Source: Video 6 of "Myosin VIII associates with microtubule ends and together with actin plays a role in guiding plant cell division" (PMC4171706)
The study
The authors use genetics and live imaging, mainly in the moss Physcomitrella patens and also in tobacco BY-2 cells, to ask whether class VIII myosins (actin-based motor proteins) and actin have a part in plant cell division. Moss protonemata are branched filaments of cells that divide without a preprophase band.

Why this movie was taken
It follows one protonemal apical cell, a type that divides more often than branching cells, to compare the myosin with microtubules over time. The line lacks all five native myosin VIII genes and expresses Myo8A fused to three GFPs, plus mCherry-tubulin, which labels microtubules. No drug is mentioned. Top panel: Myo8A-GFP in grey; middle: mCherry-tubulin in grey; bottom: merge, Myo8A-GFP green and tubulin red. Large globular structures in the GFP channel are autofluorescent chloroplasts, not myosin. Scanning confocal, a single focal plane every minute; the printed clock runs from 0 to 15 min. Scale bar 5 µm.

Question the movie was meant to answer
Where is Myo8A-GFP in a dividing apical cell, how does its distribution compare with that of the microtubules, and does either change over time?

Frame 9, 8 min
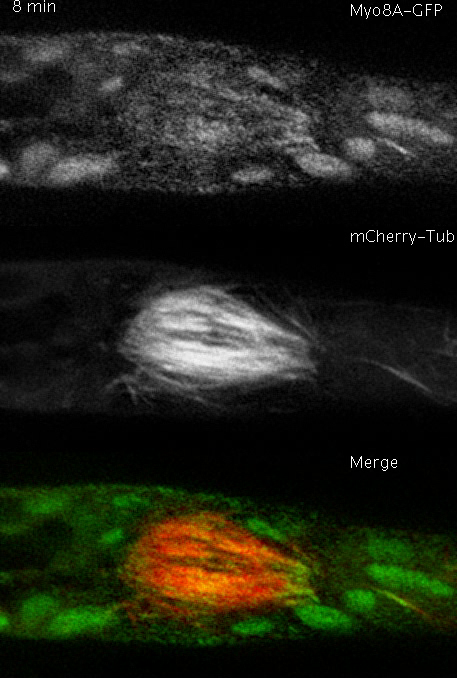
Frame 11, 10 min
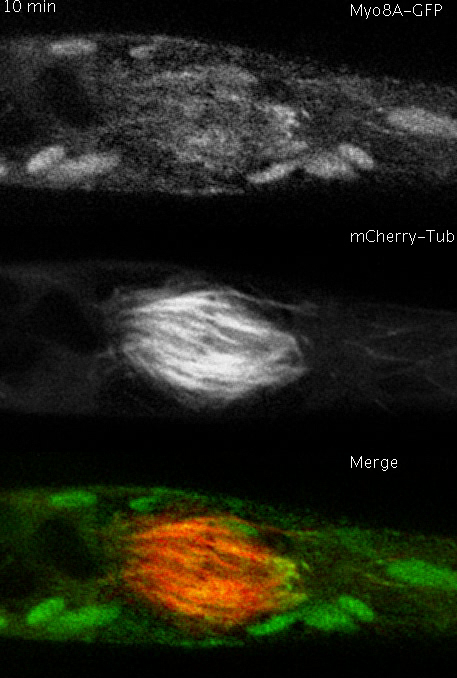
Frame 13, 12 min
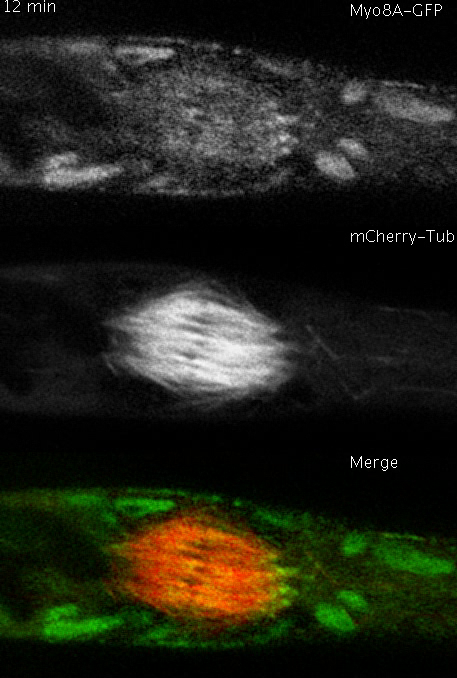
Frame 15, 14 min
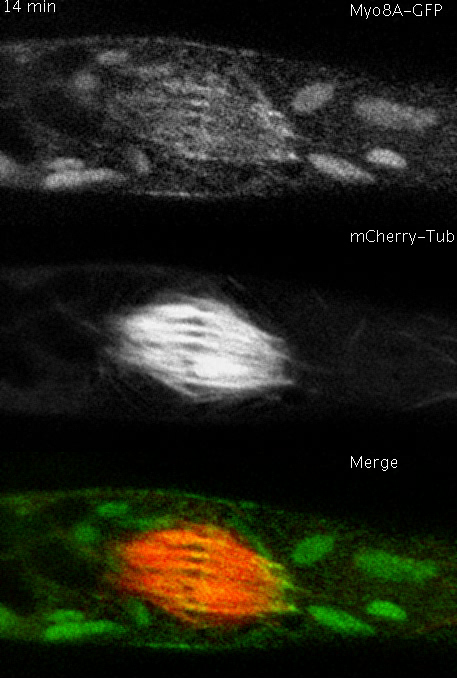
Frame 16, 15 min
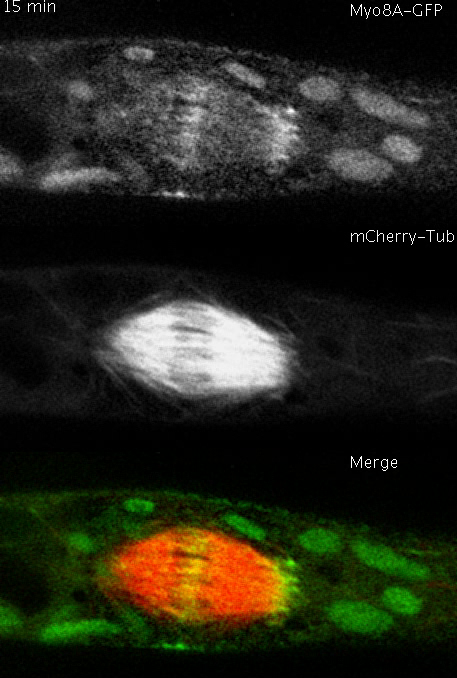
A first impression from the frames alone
Myo8A switches onto the equator within about two minutes, before visible anaphase. Seen: mid-spindle Myo8A is diffuse through 13 min, forms streaks at 14 min and a near-continuous band at 15 min, where tubulin is dimmer than in the half-spindles. Tubulin-poor slits were already lining up by 12 min, so alignment alone does not explain the delay. Inference: a cell-cycle switch or the maturing of overlapping bridge microtubules may let Myo8A load near plus ends, marking the phragmoplast midzone before a phragmoplast exists.

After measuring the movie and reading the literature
Myosin sharpens at mid-spindle near anaphase onset
In dividing moss cells a myosin spread over the spindle sharpens into a band at its middle within a few minutes, around the time the chromosomes should separate, which the authors already report.

The test this finding most needs cannot be run here: no opened Myo8A movie marks chromosomes, and those that cover the transition sample once a minute. Whether myosin sharpens before or after the chromatids part is therefore unknown.

What is seen is solid but brief. In the last frame of this movie Myo8A-GFP forms one band across the spindle equator, 1.6 um wide and 1.7 times the flanking spindle, where nothing else in that spindle exceeds 1.13 on the same score. A fixed-position score agrees (1.69 against 0.92). It is not saturation or bleed-through, since it peaks where tubulin is dim along the axis. Across the equator it follows the remaining bundles (r=0.94), so the myosin lies between the slits, not in them.

Before that frame, the first reader's 'diffuse' is roughly right for this plane: the fixed score beats its null at 8 and 9 min and is at or below it, within 0.01, at 10-14 min. The 14 min streaks are visible by eye but scarcely move the score.

Other cells put this in context. In 3 of 3 projected apical cells a weak equatorial excess exists throughout metaphase, then the ratio climbs to about 2.7-3.9 over two to three minutes. One of the three was treated with latrunculin B. A branching cell rises more gradually, 1.20 to 1.75 over about five minutes, with cortical dots confusing the score. So sharpening repeats in 4 of 4 cells, the fast version in 3 of 4.

How it sharpens varies. The mid signal itself rises in 2 of 4 apical cells (this one and latrunculin); in the other two the half-spindles lose signal instead. Loading is thus not generally shown.

On stage, the last frame has the widest tubulin-dim zone (3.8 um against 0.9-2.0 um at 10-14 min), as early anaphase looks in Video 13. Lengthening in this cell is weak and threshold-dependent. Against my reading, the ratio first rises one frame before clear lengthening in 2 of 2 projected cells with tubulin. Lengthening may lag chromatid separation, so a start up to a minute early stays possible.

The paper says all this in words and pictures: midzone and polar enrichment in the spindle, concentration at the midzone during anaphase, the same under latrunculin, and a model. Its figure of this cell stops at 14 min, so the band is only in the video. A cell-cycle switch, bridge maturation and plus-end loading remain untested in these pixels.

Verdict: real, repeated and already reported; the 'before anaphase' part cannot be told.

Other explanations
1. Sharpening begins before chromatid separation (about 15%). For: streaks at 14 min; first rise one frame before clear lengthening in 2 of 2 projected cells. Against: the largest ratio rises overlap lengthening, and the dim zone is widest in main frame 16. Not excludable without chromosomes.
2. Focus or tilt change makes a band already present come into plane (about 5% as sole cause, and may exaggerate the step). For: single plane; weak bands exist earlier in 3 of 3 projections. Against: projected movies sharpen too, and the sharpness index did not rise.
3. Bleed-through or saturation (<2%). Against: GFP peaks where axial tubulin is dim, flanks do not rise, GFP is unsaturated.
4. GFP merely follows microtubule density (<2%). True across the equator (r about 0.9), false along the axis.
5. MAP65-type bridge maturation versus exposed plus ends: untested; no such marker in these movies.

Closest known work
Nearest, opened: PMC4171706 (source). Same protein, cells and change, with stages named. Left as new: only the per-minute ratios and the finding that the myosin lies between, not in, the slits in this plane. 
PMC12708537 (opened, passages): moss SpinMi is broadly at the spindle midzone until anaphase, then at the phragmoplast midzone; LACH is at the spindle centre and lost at anaphase onset. Similar behaviour, different proteins. 
PMC5371999 (opened, review passages): midzone crosslinking at anaphase; MAP65 needed for moss phragmoplast bipolarity; no myosin VIII timing in passages read. 
PMC11074315 (search abstract only): alpha-Aurora moves from poles to phragmoplast midzone and regulates MAP65-3; not tested with myosin.

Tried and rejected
A check failed on a missing module. My first claim, that weak enrichment is 'already measurable' at 8-14 min in the main movie, came from a score with a free position; the fixed-position test supports it only at 8-9 min, so I withdrew it. My claim that the main spindle lengthens at 15 min depends on threshold and is downgraded. My claim that loading raises the midzone signal holds in 2 of 4 apical cells. 'Within about two minutes' is not general: the branching cell takes about 5 min. Video 13 dip width falls to zero after about 70 s as the gap fills, and its isolated For2A ratios of 1.3-1.5 before 100 s are noise-level. The tubulin dip in Video 7 is at most 0.03 in projection and useless for staging. Rejected: myosin in slits, bleed-through, saturation. Searches did not return a moss MAP65 localisation paper.

